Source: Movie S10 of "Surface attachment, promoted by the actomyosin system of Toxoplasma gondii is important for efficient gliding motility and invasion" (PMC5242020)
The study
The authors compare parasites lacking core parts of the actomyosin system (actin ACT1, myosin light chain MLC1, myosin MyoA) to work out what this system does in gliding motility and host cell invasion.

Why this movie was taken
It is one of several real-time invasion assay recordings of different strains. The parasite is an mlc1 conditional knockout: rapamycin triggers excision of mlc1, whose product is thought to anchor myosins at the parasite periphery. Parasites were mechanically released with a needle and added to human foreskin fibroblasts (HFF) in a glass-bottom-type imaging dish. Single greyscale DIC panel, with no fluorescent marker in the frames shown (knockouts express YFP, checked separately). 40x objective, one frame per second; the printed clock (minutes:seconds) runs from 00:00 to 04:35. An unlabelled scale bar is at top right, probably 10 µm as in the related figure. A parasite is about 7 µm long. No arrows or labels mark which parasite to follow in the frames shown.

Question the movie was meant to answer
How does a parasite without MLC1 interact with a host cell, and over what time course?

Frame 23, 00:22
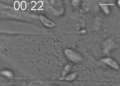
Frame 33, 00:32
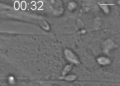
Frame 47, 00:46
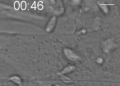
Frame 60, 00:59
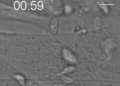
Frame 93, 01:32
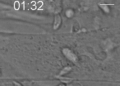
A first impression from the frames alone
Two probable entries in one field: a glider enters in about 24 s, a non-glider docks for about two minutes and then takes about two more to enter. The right-hand parasite arcs in, stops at about 00:27 and shrinks to nothing at its fixed front end by 00:51. The edge parasite is docked by about 00:04, shows no tip beyond the edge until about 02:15–02:20, and finishes near 04:15. In this pair, gliding ability goes with short delay and fast passage. Gliding and entry force may both depend on how much motor each cell retains, through residual MLC1 protein or escaped excision. Alternatively, the host site may set the speed. Two cells cannot show a correlation, but they suggest a test: does gliding before contact predict entry time cell by cell?

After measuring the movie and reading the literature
One fast and one slow entry, cause unknown
Two parasites in one field enter host cells at very different speeds, but only the slow one is shown to carry the gene knockout and its earlier movement was barely filmed, so the pair cannot tell whether gliding ability goes with entry speed.

The tests this finding needs, YFP in the fast parasite and a gliding history for the slow one, cannot be run on this clip. What can be shown is that two parasites enter at different speeds.

The right-hand parasite glides in, its leading end stops, and its visible length falls smoothly from 20 px to nothing between frames 25 and 53, while a neighbour that stays outside keeps its length. As it shortens, the zone ahead of the entry point changes more than two quiet control zones, and a parasite-shaped outline then persists there. Entry, not loss of focus, took about 25 s.

The edge parasite makes apical contact within 5 s, shows a doubtful tip beyond the edge at 2:10-2:30 and a clear one by about 3:05, and is through by about 4:10-4:17. 'Non-glider' rests on four seconds of film in which it moves. 'Docked' is also too simple, since its contact feature slides about 8 px along the edge.

The source paper uses this edge parasite as its slow mlc1 invader, arrowed from 0:00 to 4:25 and followed by a green panel at 15:00. Non-green parasite-like bodies lie beside the green one, and excision in this line is known to be incomplete. The fast glider, with no YFP shown, may therefore be an unedited parasite. I give this 50%. Against it, the cultures were enriched for egress mutants with dextran sulphate, most mlc1 knockout entries plotted in Fig 7e are also fast, and the published fast mlc1 invader, green in its last panel, enters in about 20 s. Speed does not reveal genotype. That both are knockouts from a broad spread is nearly as likely, 40%. Residual MLC1 is less so, because staining is at background from 48 h. A host-site effect cannot be separated with one cell per site.

Other movies do not settle it: 2 of 2 fast invaders move in before entry, but the 1 slow invader starts in contact.

Fast and slow entries, stalls and late junctions in motor mutants are in print. Only the proposed cell-by-cell test was not found in five searches, and this clip gives it no support. It would be a sensible experiment if YFP were read in every cell.

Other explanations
1. Both are knockouts drawn from the broad mlc1 cKO spread in Fig 7e (about 25-360 s): about 40%. For: confirmed fast knockouts and dextran enrichment. Against: non-green bodies in the same field. 2. Host site alone sets the speed (thin debris-bearing edge versus flatter cell body): about 5% alone, may contribute to 1 or the main reading; not separable with one cell per site. 3. Residual MLC1 dose differing between excised cells: about 3%. Against: MLC1 at background from 48 h (Fig 6a), though hours after rapamycin for this clip are not stated. 4. Fast cell only left focus: about 2%, opposed by the fixed front, smooth shortening and the outline ahead.

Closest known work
Nearest: PMC5242020 (source, opened): same fast/slow spread among mlc1 cKO (n=15 events stated); no per-cell pairing with gliding. PMC3954763 (opened, passages): myoA KO entry from about 25 s and smooth to almost 10 min stop-and-go, junction formation delayed; low mlc1 excision. PMC5101828 (opened, passages): MyoA+ mean 29.8 s (n=235), MyoA-null mean 267 s (n=300), host ruffles push mutants in. PMC6893294 (opened, passages): entry slows as the nucleus reaches the junction, mutants usually blocked there. PMC5473411 and PMC4711953: search listing only, not opened. Left as new: only the proposal to test gliding against entry time cell by cell, with no result attached.

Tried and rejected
First automatic track locked onto a static bright spot and was discarded; a check replaces it. Local contrast of the internal body in a check rose only from about frame 78, later than the outline seen by eye; the before/after comparison with controls shows the rise from frames 30-46. Kymograph of the edge cell is blurred by swinging and gives no firm onset. My first draft gave the mixed-genotype reading 65% before I had read the dextran-sulphate enrichment step; lowered to 50%. Rejected: defocus, repeated frames and drift as the cause of the shortening.

